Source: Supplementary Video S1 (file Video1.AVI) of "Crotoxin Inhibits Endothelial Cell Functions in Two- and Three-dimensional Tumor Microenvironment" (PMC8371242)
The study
The authors treat cultured mouse endothelial cells (t.End.1, a line derived from a thymus hemangioma) with crotoxin, a toxin from the venom of the rattlesnake Crotalus durissus terrificus, and test their growth, adhesion, movement and tube formation.

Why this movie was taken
It belongs to a time-lapse test of single cells plated at low density on a flat surface coated with type I collagen and fibronectin. By file order this should be the control, without toxin, in RPMI medium with 2% serum; the companion Video S2 shows cells given 50 nM crotoxin for 1 h and then washed. The file has no caption or label, so the treatment is not fully certain. It is a single grey transmitted-light view with no fluorescent marker, taken with a 10x objective. The text gives one image every 5 min and an 8 h period for the videos, but 54 frames do not match both, so the frame interval is unsure. No clock or scale bar is visible in the frames shown.

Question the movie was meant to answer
How do individual endothelial cells behave over time on this coating, in shape, protrusions and movement?

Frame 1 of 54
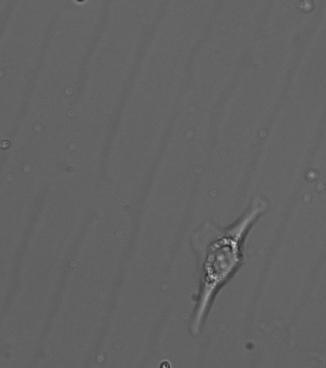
A single t.End.1 endothelial cell, with no neighbour in view, is attached and already spread on the collagen-fibronectin coating. In such cells, integrins bind these matrix proteins and link them to actin. Branched actin polymerisation, driven by Rac and Arp2/3, pushes out thin lamellipodia; new adhesions hold them, and Rho-driven myosin contraction pulls the body forward and frees the rear. Without cell-cell junctions, direction depends on which protrusion wins. The experiment asks how this cycle runs in an isolated cell, probably an untreated control, as a baseline for crotoxin's effects.

At this moment the cell is elongated and bipolar, drawn out between two opposite processes that are probably anchored at their tips. One process ends in a small, faint flare, while the other tapers to a narrow, blunt end that could be a retracting tail. A very thin sheet also spreads from one flank of the body, most likely a lamellipodium, so the cell may have more than one candidate front. The thick centre holds the nucleus, with probable nucleoli, surrounded by refractile granules, likely vesicles and other organelles. The faint parallel streaks in the substrate run roughly along the cell's axis, so contact guidance is possible, but one frame cannot show this or the direction of travel.

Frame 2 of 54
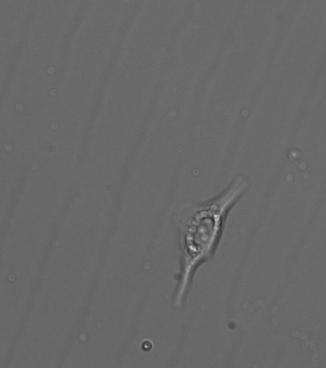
The cell is shifting its weight toward the flared process and starting to pull in the opposite one, the first hint of which end leads. The whole field moved between frames, so the cell must be judged against particles fixed to the substrate. Measured that way, the narrow process has shortened slightly toward a speck beside it, and the nucleus with its ring of granules has moved a little toward the flared end. The flared tip has barely advanced, but its process has broadened.

This pattern fits myosin II contraction pulling the body toward firmer adhesions at the flared end while weaker ones at the narrow tip slip or disassemble. Flow of cytoplasm into the wider process is a further guess. The step is small, so a brief fluctuation remains possible. The tail reading from the first note gains support. The thin sheet on the flank persists without clear advance, so it is not yet steering the cell.

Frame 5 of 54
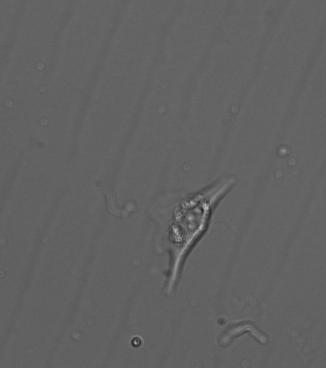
The cell is now building a front along its flank. The thin sheet there has widened step by step, measured against particles fixed to the substrate, and now fringes more of the body toward the narrow process, as a growing lamellipodium driven by branched actin would. The nucleus and granules have shifted toward the flared end and sideways toward this sheet, and some granules have gathered into a compact cluster on that side. The opposite edge has lost its notch and become a smooth, taut-looking margin, probably under actomyosin tension.

The narrow process shortened mostly at the start, then nearly stalled, which fits some adhesions slipping while the remaining ones held. The flared tip has not advanced, so the second note favoured it too readily: both processes may be becoming lateral anchors while the cell turns its axis of travel. Full repolarisation is not yet shown. The refractile bent object nearby appeared too abruptly to be an outgrowth of this cell.

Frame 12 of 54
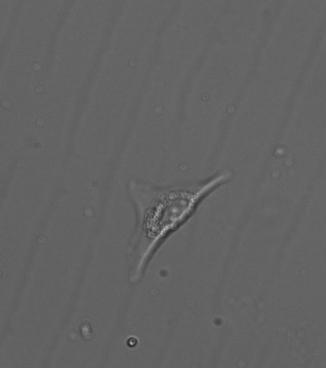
The cell has moved its travel axis sideways, replacing one anchor on the way. The flank sheet advanced and now ends in a distinct corner, while the nucleus and granules followed it, measured against fixed particles. The cell is now roughly triangular, with a broad thin front and a thick, taut ridge along the opposite margin, as expected if Rac-driven actin extends the sheet and myosin contracts the rear.

The narrow process was exchanged in steps: it shortened to the substrate speck, a second branch appeared on the sheet side, both briefly formed a fork, then the old branch vanished within one recorded step while the new one stayed. An adhesion near the speck probably held until tension broke or disassembled it. This corrects my reading of that process as a lasting lateral anchor. The flared tip has barely moved and does fit one.

The front's concave edges suggest tension between its corner and the processes. Granules mostly lie between nucleus and front; Golgi-side polarity is possible but unmarked.

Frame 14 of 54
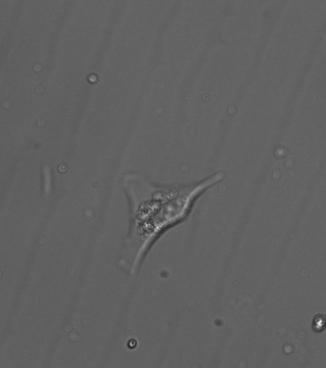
The cell is carrying its body toward the front corner while both lateral anchors give way. Against the fixed specks, that corner has pushed outward and gained a blunter edge, and the nucleus and granules have followed in the same direction. The long-held flared tip shortened mainly in the first recorded step and then paused, while the opposite tip pulled in mostly in the second. My reading of the flared tip as a lasting anchor therefore no longer holds. Staggered shortening suggests that adhesions at each end yield separately under shared actomyosin tension.

Beside the second tip, a thin sheet with its own small corner now lies on the front side, so the cell may be making new adhesions there before giving up the old one, as in the earlier exchange.

The rear ridge now bends around the nucleus, probably because this stiff organelle resists the contracting margin. The granules have regrouped from an arc into clumps ahead of the nucleus, possibly by microtubule transport or cytoplasmic flow.

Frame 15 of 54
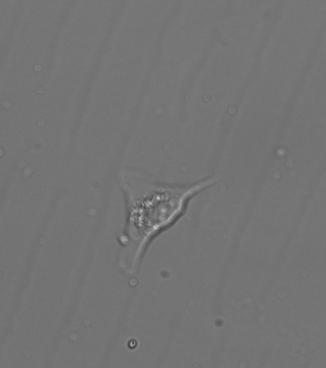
The cell keeps moving toward its front corner, but now mainly the formerly flared process yields while the opposite tip holds. Against fixed specks, the nucleus and its granules advanced by a small part of a nuclear width, and the thin front and adjoining free edge advanced with them. The rear ridge followed and still bends sharply around the nucleus, as expected if myosin tension hauls the body forward.

The formerly flared process shortened again, and its blunt end became a fine, faint taper, perhaps a retraction fibre still attached as adhesions behind it release. The opposite tip hardly moved, while the thin sheet beside it became somewhat broader. That supports new adhesion forming there before the old one is lost, though no exchange has happened yet. So the last note's double release is better read as alternating slip and hold.

The granules again form an arc ahead of the nucleus, so the clumps were transient, although a focus change may add to this. The round body at the free edge appeared abruptly, as other loose particles did, so it is probably debris rather than a bleb.

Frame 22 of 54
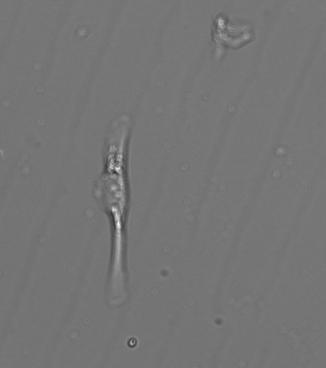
The cell has lost its last side anchor and become bipolar again, with two growing ends. The formerly flared process shortened gradually at first, then disappeared, and the bent rear margin straightened beside the nucleus. The nucleus moved sideways by more than its own width, while the free edge ahead advanced less. Release of the last adhesions probably let stored actomyosin tension bring the rear forward.

Meanwhile, the front corner lengthened into one end. Opposite it, the broadening sheet absorbed the narrow tip into a rounded lobe that pushed outward. The predicted handover of adhesions therefore looks right, but that tip became a protrusion, so the single-front picture was too simple.

The granule arc split to both sides of the nucleus as the body narrowed. Latterly, the nucleus has shifted toward the former corner's end, which is still extending, while the opposite process has thinned into a stalk and its tip has slowed. The corner's end is probably gaining dominance, though the other has not retracted. A faint thin bulge beside the nucleus may be a new flank protrusion.

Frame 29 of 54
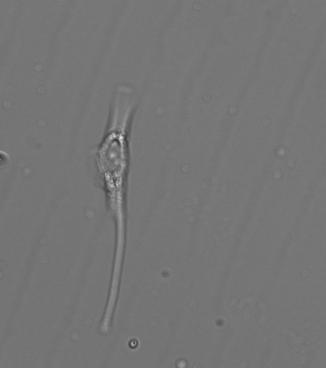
The cell is stretching along one axis while its body moves toward the former corner's end, which is becoming the dominant front. Against fixed specks, this broad, flared, thin end advanced step by step and the nucleus kept pace or slightly gained on it, as expected if branched actin and new adhesions extend the front while myosin pulls the body after it.

The opposite process did not retract. Its lobe narrowed early to a small blunt tip, yet that tip kept creeping outward, more slowly in later steps. My earlier reading of this end as losing out was therefore premature. Microtubules or bundled actin may support the slender stalk. It bends along the substrate streaks, so contact guidance is possible.

The nucleus quickly moved into the granules ahead of it, leaving a thin cap and flanking rows; most granules now sit behind it, at the stalk's base. This weakens the idea of a stable Golgi-side front. The flank bulge shrank rather than becoming a protrusion.

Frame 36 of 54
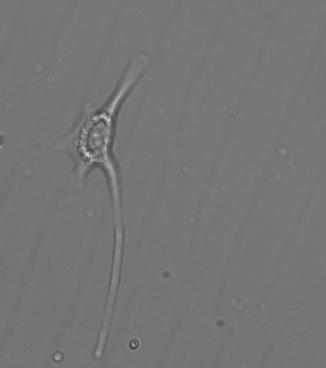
The cell is opening a third direction of travel from its flank while both long ends keep growing. Against fixed specks, the two tips continued outward in opposite directions and slowed only at the last step. The nucleus first followed the former corner's end, then stalled, shifted sideways toward the flank and slipped back slightly.

A faint sheet had appeared on that flank before this sideways turn. It later drew out to a fine point, and a short process emerged near the stalk's base, forming a fork. The opposite margin now bends around the nucleus, as if new flank adhesions pull the body off the line between the two tips; traction is inferred, not measured. My reading that the flank bulge had failed now looks premature, since this flank became protrusive again.

The former corner's broad end narrowed into a second stalk as it advanced, so its dominance is also less certain. The granules left the other stalk's base and gathered mainly on the nucleus's flank side, repeating the arrangement seen during the earlier turn. That could be organelle repositioning or passive displacement by the nucleus.

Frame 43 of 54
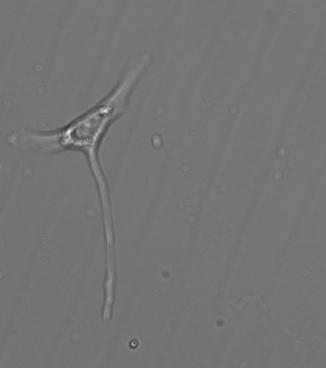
The cell is building its flank into the largest front and starting to withdraw the long stalk, but its body is not following that front. At first three small protrusions competed on this flank: the pointed sheet, the fork branch near the stalk's base, which kept lengthening, and a weaker one beside the upper process. Between frames 39 and 41 the fork branch and the weaker one disappeared as separate protrusions, while the pointed sheet widened into a broad lamellipodium that then drew out well beyond the body. The winner probably had stronger Rac-driven actin growth and adhesion.

The nucleus drifted toward the flank and the stalk's base until frame 39. It then moved back past its starting level, by most of a nuclear length, away from the stalk and roughly at right angles to the new front. Its long axis swung onto the line between this front and the upper process, whose tip barely changed overall, and the margin joining them pulled taut. The two anchors together probably hauled the body onto that line as the stalk gave way.

The stalk tip retracted slowly, then faster, and the stalk straightened, as expected if its adhesions slip under myosin tension. The slowing noted earlier was thus a prelude to retraction. Granules now cluster at both ends of the nucleus, not only frontward, arguing again against stable Golgi-side polarity.

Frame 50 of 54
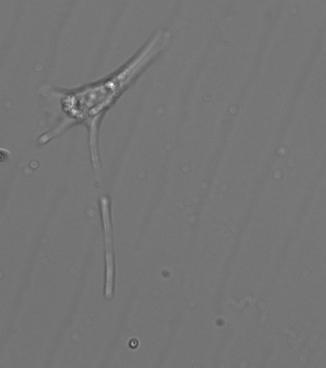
The cell has abandoned the flank front and is moving away from its long tail, tearing it as it goes. The flank lamellipodium kept extending until about frame 45, when its tip reached the edge of the view, then narrowed into a rod and shortened, so winning the earlier contest did not make it last. Meanwhile the nucleus moved about one nuclear length, first straight away from the tail and only after frame 47 toward the upper process. That process's tip advanced past fixed specks, and a few granules entered it.

The tail tip retracted at first, then almost stopped by frame 48. A thickening slid along the shaft toward the body faster than the tip followed, so cytoplasm was probably being drawn in from the far end. Nearer the body the shaft thinned, and at frame 47 a bead-like swelling sat where it narrowed. By frame 50 a blunt-ended distal piece lies apart, facing a tapered stump. Adhesions probably held the far end while myosin tension and body movement stretched the shaft, until membrane and cytoskeleton failed there. In other endothelial cells, a bacterial protein that blocks rear detachment likewise leads to elongation and fragmentation (PMC7842913). An unresolved thread may still join the two parts here.

A faint sheet now spreads from the granule-rich end of the body, where the formerly taut margin first bulged, probably a new lamellipodium competing with the upper process.

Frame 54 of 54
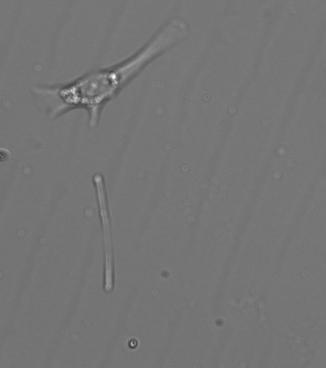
The cell sheds its tail and, released from that pull, spreads between the upper process and the opposite sheet. At frame 51 a faint taper still nearly bridged the gap, so the final break probably came just after; the stump then recoiled quickly and slowed as it shortened toward the body, as expected when tension is released.

The detached piece did not simply shrink. Its near end advanced toward the body, beginning while the taper still nearly bridged the gap, then slowed while its far end crept inward, so it ended roughly a sixth longer than at frame 50. Its middle faded as the far end grew more contrasty, so the piece was probably redistributing its contents rather than gaining material. Cytoplasm already flowing toward the body could refill the stretched thread. Residual motility is also possible, because enucleated cells of other types still polarise and migrate on flat surfaces (PMC7500557).

The flank rod collapsed within one recorded step, while the sheet beside it broadened and later hollowed between two ribs. The upper tip widened and advanced, but the nucleus shifted mainly away from the tail, and granules withdrew from that process. The body has therefore not committed to either protrusion: this probable control cell ends with competing fronts, still repolarising.

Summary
The t.End.1 cell moves by extending thin, probably actin-driven sheets, attaching them to the collagen-fibronectin coating, and pulling its body while older attachments yield. Integrins, Rac and myosin are inferred from other work. Times assume 5 min per frame, the interval used in related t.End.1 time-lapse work (PMC6414609), or about 9 min if the movie spans 8 h.

The cell began bipolar, then built a flank front and became triangular by frame 12 (55 or 100 min). It lost its last side anchor and was bipolar again by frame 22 (1.8 or 3.2 h). Both ends then grew, roughly doubling its starting length by frame 36 (2.9 or 5.3 h), while new flank protrusions competed. One became a broad front by frame 43 (3.5 or 6.3 h), but the body did not follow it and it later collapsed. Meanwhile the long tail retracted, thinned and broke around frames 50-51 (about 4.1 or 7.5 h). By frame 54, the body had moved roughly five nuclear lengths from its start and carried competing protrusions, with the tail piece left behind.

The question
This movie answers the question partly. For this cell, the behaviour is clear: it stays spread, changes repeatedly between bipolar and multipolar shapes, and travels while re-choosing its front. Frames 1-12 show the flank becoming a front, frames 12-22 show anchors released or turned into protrusions, frames 22-36 show two-ended elongation, frames 36-50 show fronts competing and failing, and frames 50-54 show the tail shed. The body moved without any visible neighbour, so contact with one was not needed.

It cannot show what is typical, because only one cell is followed. The cell in the companion movie, probably toxin-treated, also elongates and builds sheets on its flank, so these behaviours alone do not mark a control. Speed is uncertain without a scale bar or known interval, and a crotoxin effect needs confirmed treatments and many cells.

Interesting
First, the detached tail piece did not just shrink: its near end advanced toward the body before slowing (frames 50-54), while its middle faded. A thickening had already slid toward the body along the intact tail (frames 43-47), so cytoplasm may simply have kept flowing into the stretched thread, or the piece may retain working actomyosin. The advance is clear; its cause is not. Longer imaging with LifeAct, a membrane dye and blebbistatin could separate these.

Second, both tips grew outward for many frames (22-36) before the tail yielded. Slow adhesion release or weak rear contraction could explain this. Guidance by the substrate streaks is at most partial: the far stalk turned to within about 10° of them, but the cell's net path crossed them at about 50°, and the companion cell elongated without visible streaks. Elongation is certain, the mechanism a guess. Paxillin imaging, graded fibronectin, myosin inhibition and streak-free coatings would test it.

Third, the granules repeatedly changed sides of the nucleus (frames 12, 22, 36, 54), so their position does not reliably predict the front. The nucleus may displace them, or motors may carry them. I am fairly sure they rearrange, but not what they are. Lysosome and Golgi markers, with nocodazole, would help.

